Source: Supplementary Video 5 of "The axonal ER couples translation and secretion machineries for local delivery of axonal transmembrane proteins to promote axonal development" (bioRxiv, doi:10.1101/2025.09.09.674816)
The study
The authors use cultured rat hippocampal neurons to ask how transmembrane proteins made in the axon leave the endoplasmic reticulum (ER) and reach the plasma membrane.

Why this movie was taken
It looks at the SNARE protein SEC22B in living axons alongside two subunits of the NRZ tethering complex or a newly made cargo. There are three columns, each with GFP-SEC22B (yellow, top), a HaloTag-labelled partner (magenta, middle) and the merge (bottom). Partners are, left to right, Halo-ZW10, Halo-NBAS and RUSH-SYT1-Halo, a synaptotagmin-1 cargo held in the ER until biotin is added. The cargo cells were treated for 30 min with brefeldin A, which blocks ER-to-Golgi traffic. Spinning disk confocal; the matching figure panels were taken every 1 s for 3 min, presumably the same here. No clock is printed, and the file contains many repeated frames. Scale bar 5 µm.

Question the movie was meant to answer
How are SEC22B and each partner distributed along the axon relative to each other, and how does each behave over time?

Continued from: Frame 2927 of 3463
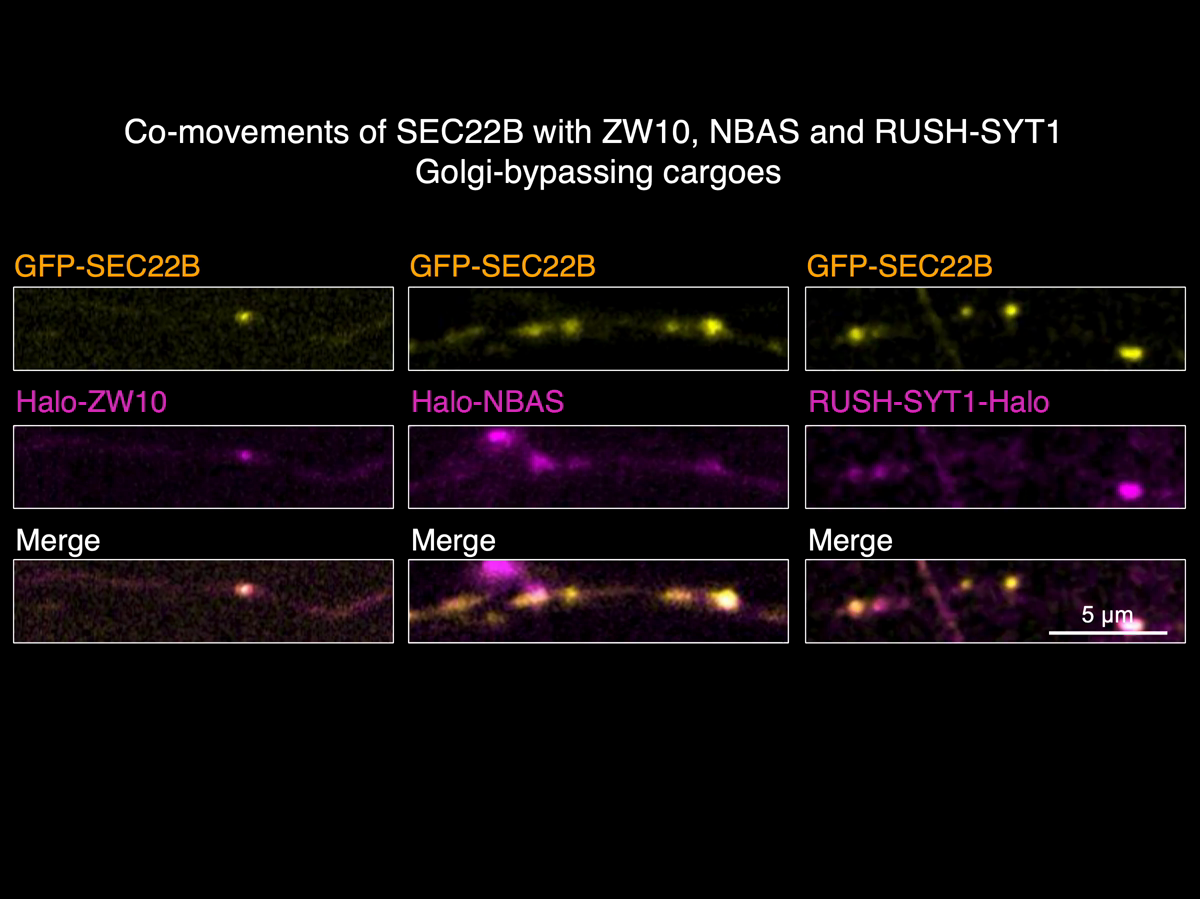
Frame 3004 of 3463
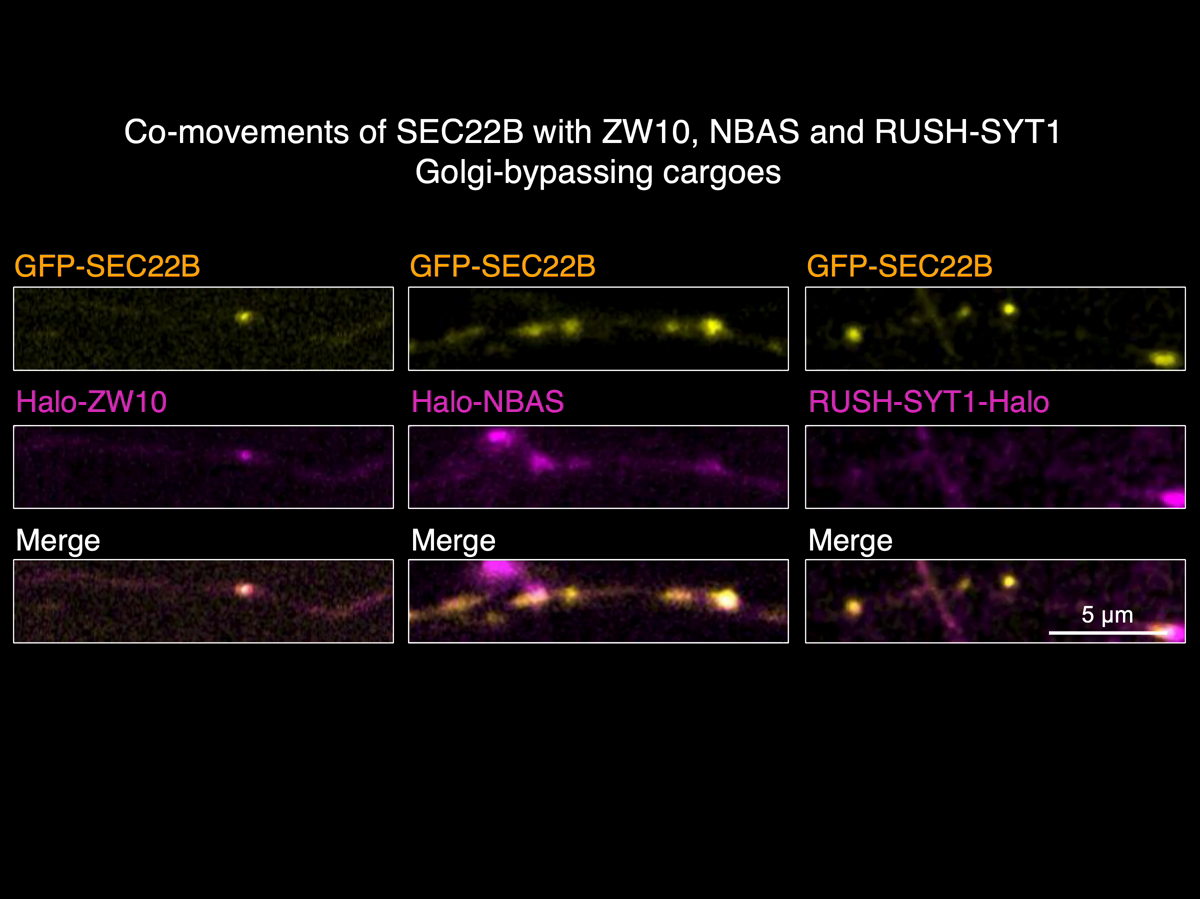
The SYT1–SEC22B carrier farther from the crossing neurite rests for most of this interval, staying within about 0.2 µm. It then reverses and runs some 1.4 µm outward in about two images, reaching the edge of the imaged area again. Just before the run, SYT1 elongates outward. During it, SYT1 leads SEC22B by at least 0.4 µm, though the edge cuts off its signal. SYT1 has led in both directions, so exposure delay remains the simplest explanation. The carrier alternates probably motor-driven runs with pauses, and brefeldin A does not abolish this movement.

In the other structure, the inner lobe also leaves the body. Carrying both proteins, it moves from about 1.1 to 1.5 µm away, then its SEC22B continues to about 2.3 µm and on to the crossing neurite, where it is lost against the neurite's own signal. Its SYT1 becomes too weak to follow. A small carrier departing now fits better than the single stretched membrane I had considered. The body is left as one compact, stationary SEC22B spot with weak SYT1, so cargo-bearing membranes have left on both sides of it.

The cargo-poor SEC22B spots stay put, and the ZW10 and NBAS axons are unchanged.

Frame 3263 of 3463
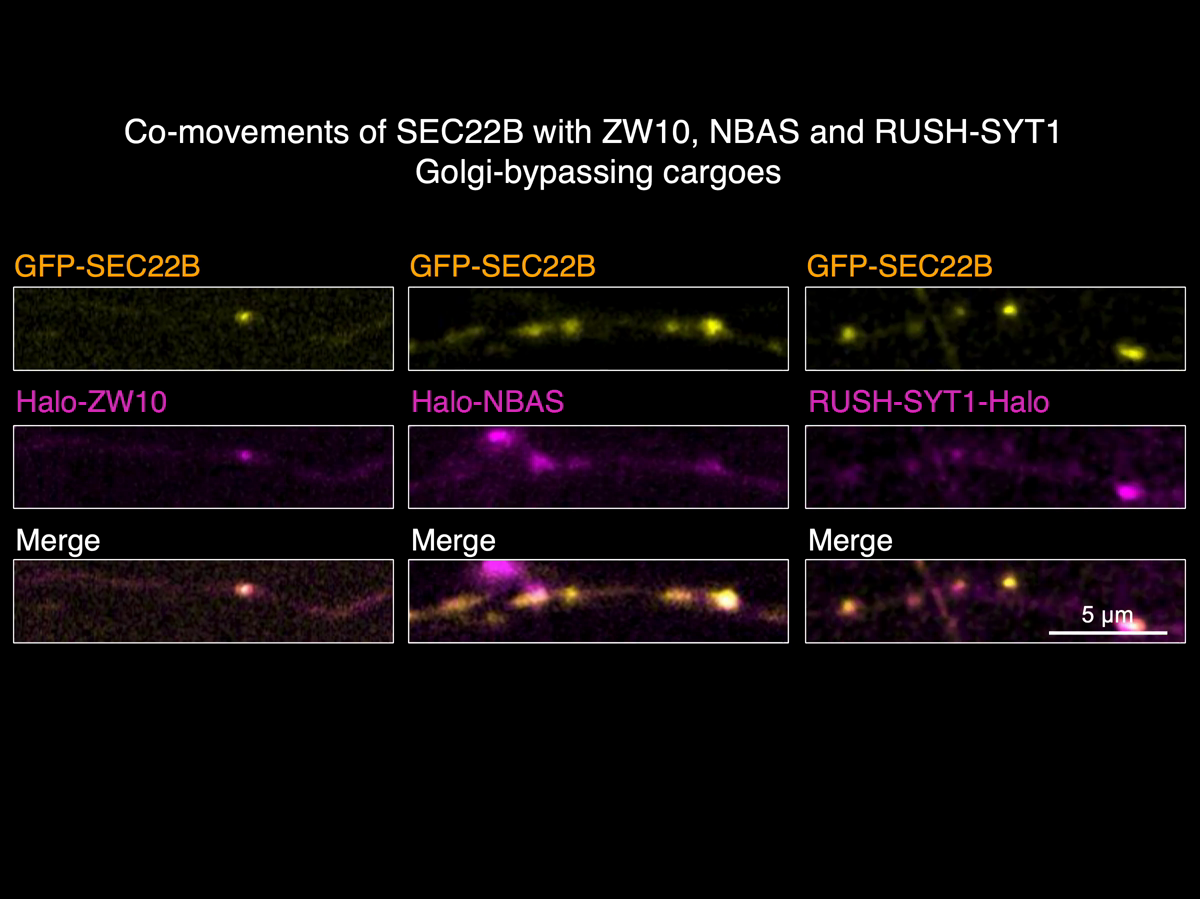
The SYT1–SEC22B carrier farther from the crossing neurite makes two longer excursions out of the imaged area, each lasting about 14 images. Both proteins disappear past its edge, return about 2 µm inside, disappear again and return to nearly the same place. The similar brightness and elongated shape suggest one carrier shuttling, although its identity cannot be checked outside the field. Losing and regaining both signals together strengthens the case for shared or tightly linked membrane. SYT1 leads while the carrier moves, and the two nearly coincide once it rests, so their offset is not a fixed arrangement.

Near the other structure, a small carrier with SYT1 and fainter SEC22B comes back out of the crossing neurite's position. It shuttles between about 1.7 and 2.8 µm from the body several times and ends close to the neurite. The body hardly moves, and no clear bridge persists, as expected if it is separate.

The dimmer round SEC22B spot is mobile too: it moves about 0.8 µm toward the crossing neurite and returns most of the way. SYT1 at the spot rises at about this time, so it may pick up or meet some cargo, or lie over cargo in the shaft. The brighter one remains stationary and SYT1-poor. The ZW10 and NBAS axons are unchanged.

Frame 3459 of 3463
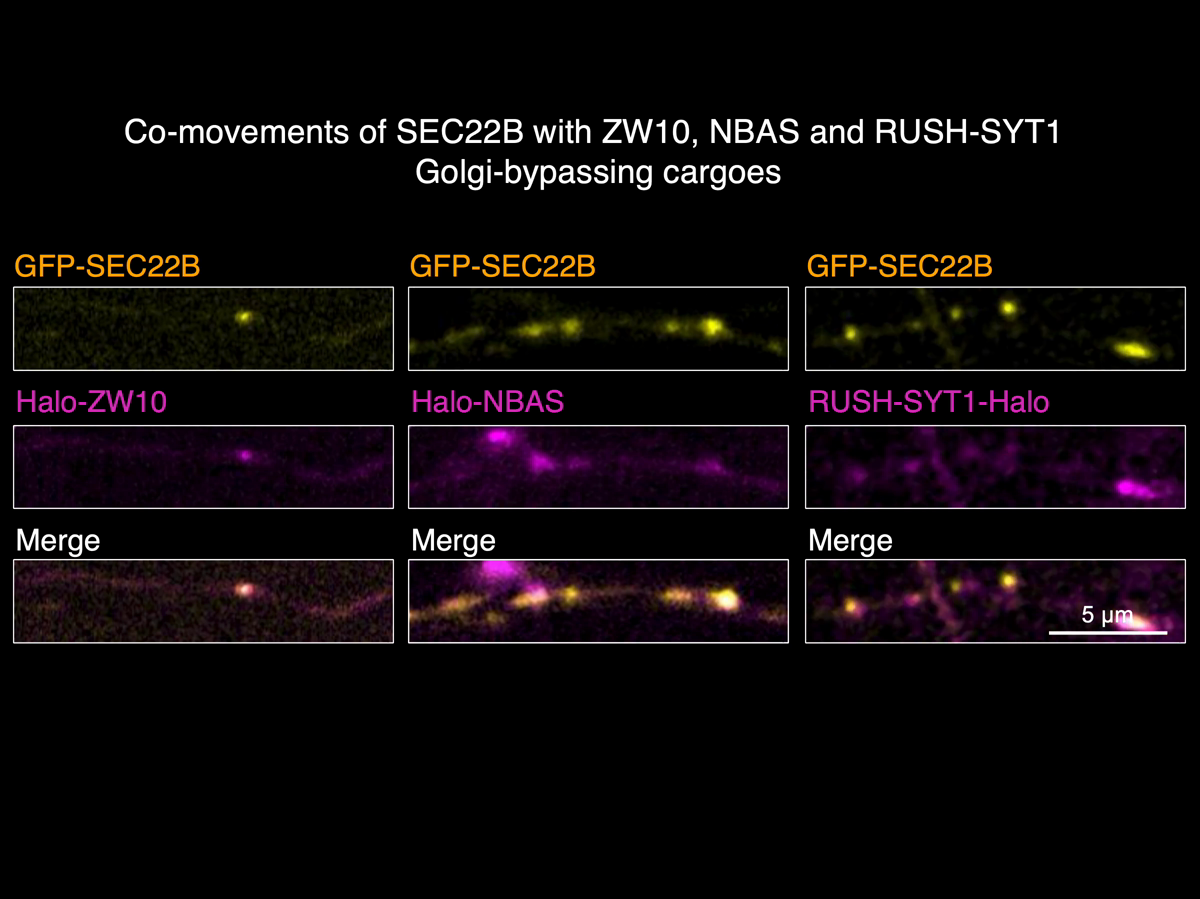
The SYT1–SEC22B carrier stops its long excursions and stays just inside the edge of the imaged area, where a second membrane seems to join it. It creeps about 0.4 µm toward the crossing neurite and back, both proteins together. Near the end, a small SEC22B spot appears at the edge, nearly 2 µm from the carrier. SYT1 of the same image already reaches from the carrier toward it. One image later the spot is gone and the carrier has lengthened from roughly 1.1 to 1.5 µm. A small carrier arriving and docking, overlapping or fusing fits this best; a tubule pulled from the main body is less likely, as SEC22B appears first as a separate spot.

The other structure's SEC22B body stays put, and the small SYT1–SEC22B carrier makes one more short trip near the neurite. The dimmer round SEC22B spot keeps weak SYT1, above its earlier level, so the overlap may not have been a chance encounter, though shaft cargo could contribute. The ZW10 and NBAS axons are unchanged.

Across the movie, SEC22B travels with each partner on a subset of membranes, and with SYT1 despite brefeldin A. This supports shared or linked carriers independent of a brefeldin-sensitive step, but shows neither fusion nor surface delivery.

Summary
Axonal SEC22B sits on discrete membranes, some mobile and some stationary, that pause, run and reverse, probably under opposing microtubule motors. The three axons play in turn, about 180 images each and one new image per six file frames. If images are 1 s apart, each sequence lasts 3 min and the fastest runs reach roughly 1 µm/s.

By frame 869, a paused SEC22B–ZW10 carrier shifts, reverses and stops about 1.7 µm from its start; by 1240 it has run nearly 3 µm with both proteins.

From about 1240 to 2293, a SEC22B–NBAS carrier shuttles to, and often just past, an NBAS-poor resident SEC22B spot. A limb or small carrier with both proteins repeatedly leaves it and returns (1569, 1968). By 2136 a small SEC22B membrane without detectable NBAS reaches another SEC22B spot, which stays brighter.

From 2383, SYT1 and SEC22B move together despite brefeldin A. One carrier reverses and twice leaves and re-enters the field (by 3263), and a small carrier seems to join it at the end. Another structure releases two smaller SYT1–SEC22B carriers in opposite directions (2927, 3004), leaving a SEC22B-rich, cargo-poor body.

SEC22B, its NRZ partners and this cargo therefore share or travel on linked membranes, possibly carriers that bypass the Golgi.

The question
Partly answered. SEC22B overlaps each partner on a subset of structures (frame 1): one clear punctum with ZW10, some with NBAS, and elongated structures with SYT1. NBAS-rich, SEC22B-poor and SEC22B-rich, SYT1-poor structures show that overlap is incomplete. Each partner shares bidirectional, stop-and-go movement with SEC22B: ZW10 at 869–1240, NBAS at 1296–2388, and SYT1 at 2822–3459. The partner usually leads during fast runs in either direction, as sequential exposure would produce. Nearby stationary structures rule out drift for NBAS and SYT1. Binding of NRZ to SEC22B and other ER SNAREs in other cells [PMC4206994] makes co-transport plausible, but usually places the tether on the ER rather than on a moving carrier.

One axon per pair cannot show how common this is. The movie does not distinguish one membrane from two linked ones, place all three proteins on one carrier, or show ER exit, fusion or surface delivery. No untreated SYT1 comparison is shown in this movie.

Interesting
1. The SEC22B–NBAS carrier repeatedly visits one resident SEC22B spot, which reappears afterward (1366, 1611, 2136, 2388). This could be a docking or exchange site. Repeated visits are clear; exchange is a guess. Photoactivating SEC22B on the carrier, with ER-exit-site markers, would test transfer.

2. SEC22B–NBAS membrane reaches almost 3 µm out while its main body barely moves. The first limb has a SEC22B bridge and looks like a tubule (1569); later swellings have none and may be small carriers (1968). The ER–Golgi intermediate compartment, whose tubules and vacuoles persist in brefeldin A in other cells [PMC6182704], is a candidate identity, but none of its markers is shown. Fast simultaneous two-colour super-resolution imaging with ER and intermediate-compartment markers, plus acute kinesin or dynein inhibition, could separate tubules from tandem carriers.

3. SYT1-rich carriers leave a SEC22B-rich body that stays behind with weak SYT1 (2927–3004), and a bright round SEC22B spot stays nearly stationary with very little SYT1 throughout. Cargo may be sorted away from most SEC22B as carriers form, or SEC22B may mark distinct compartments. The departures are clear, sorting is a guess. Endogenous tagging, with ER-exit, ERGIC and endolysosomal markers, and tracking from biotin addition would help.

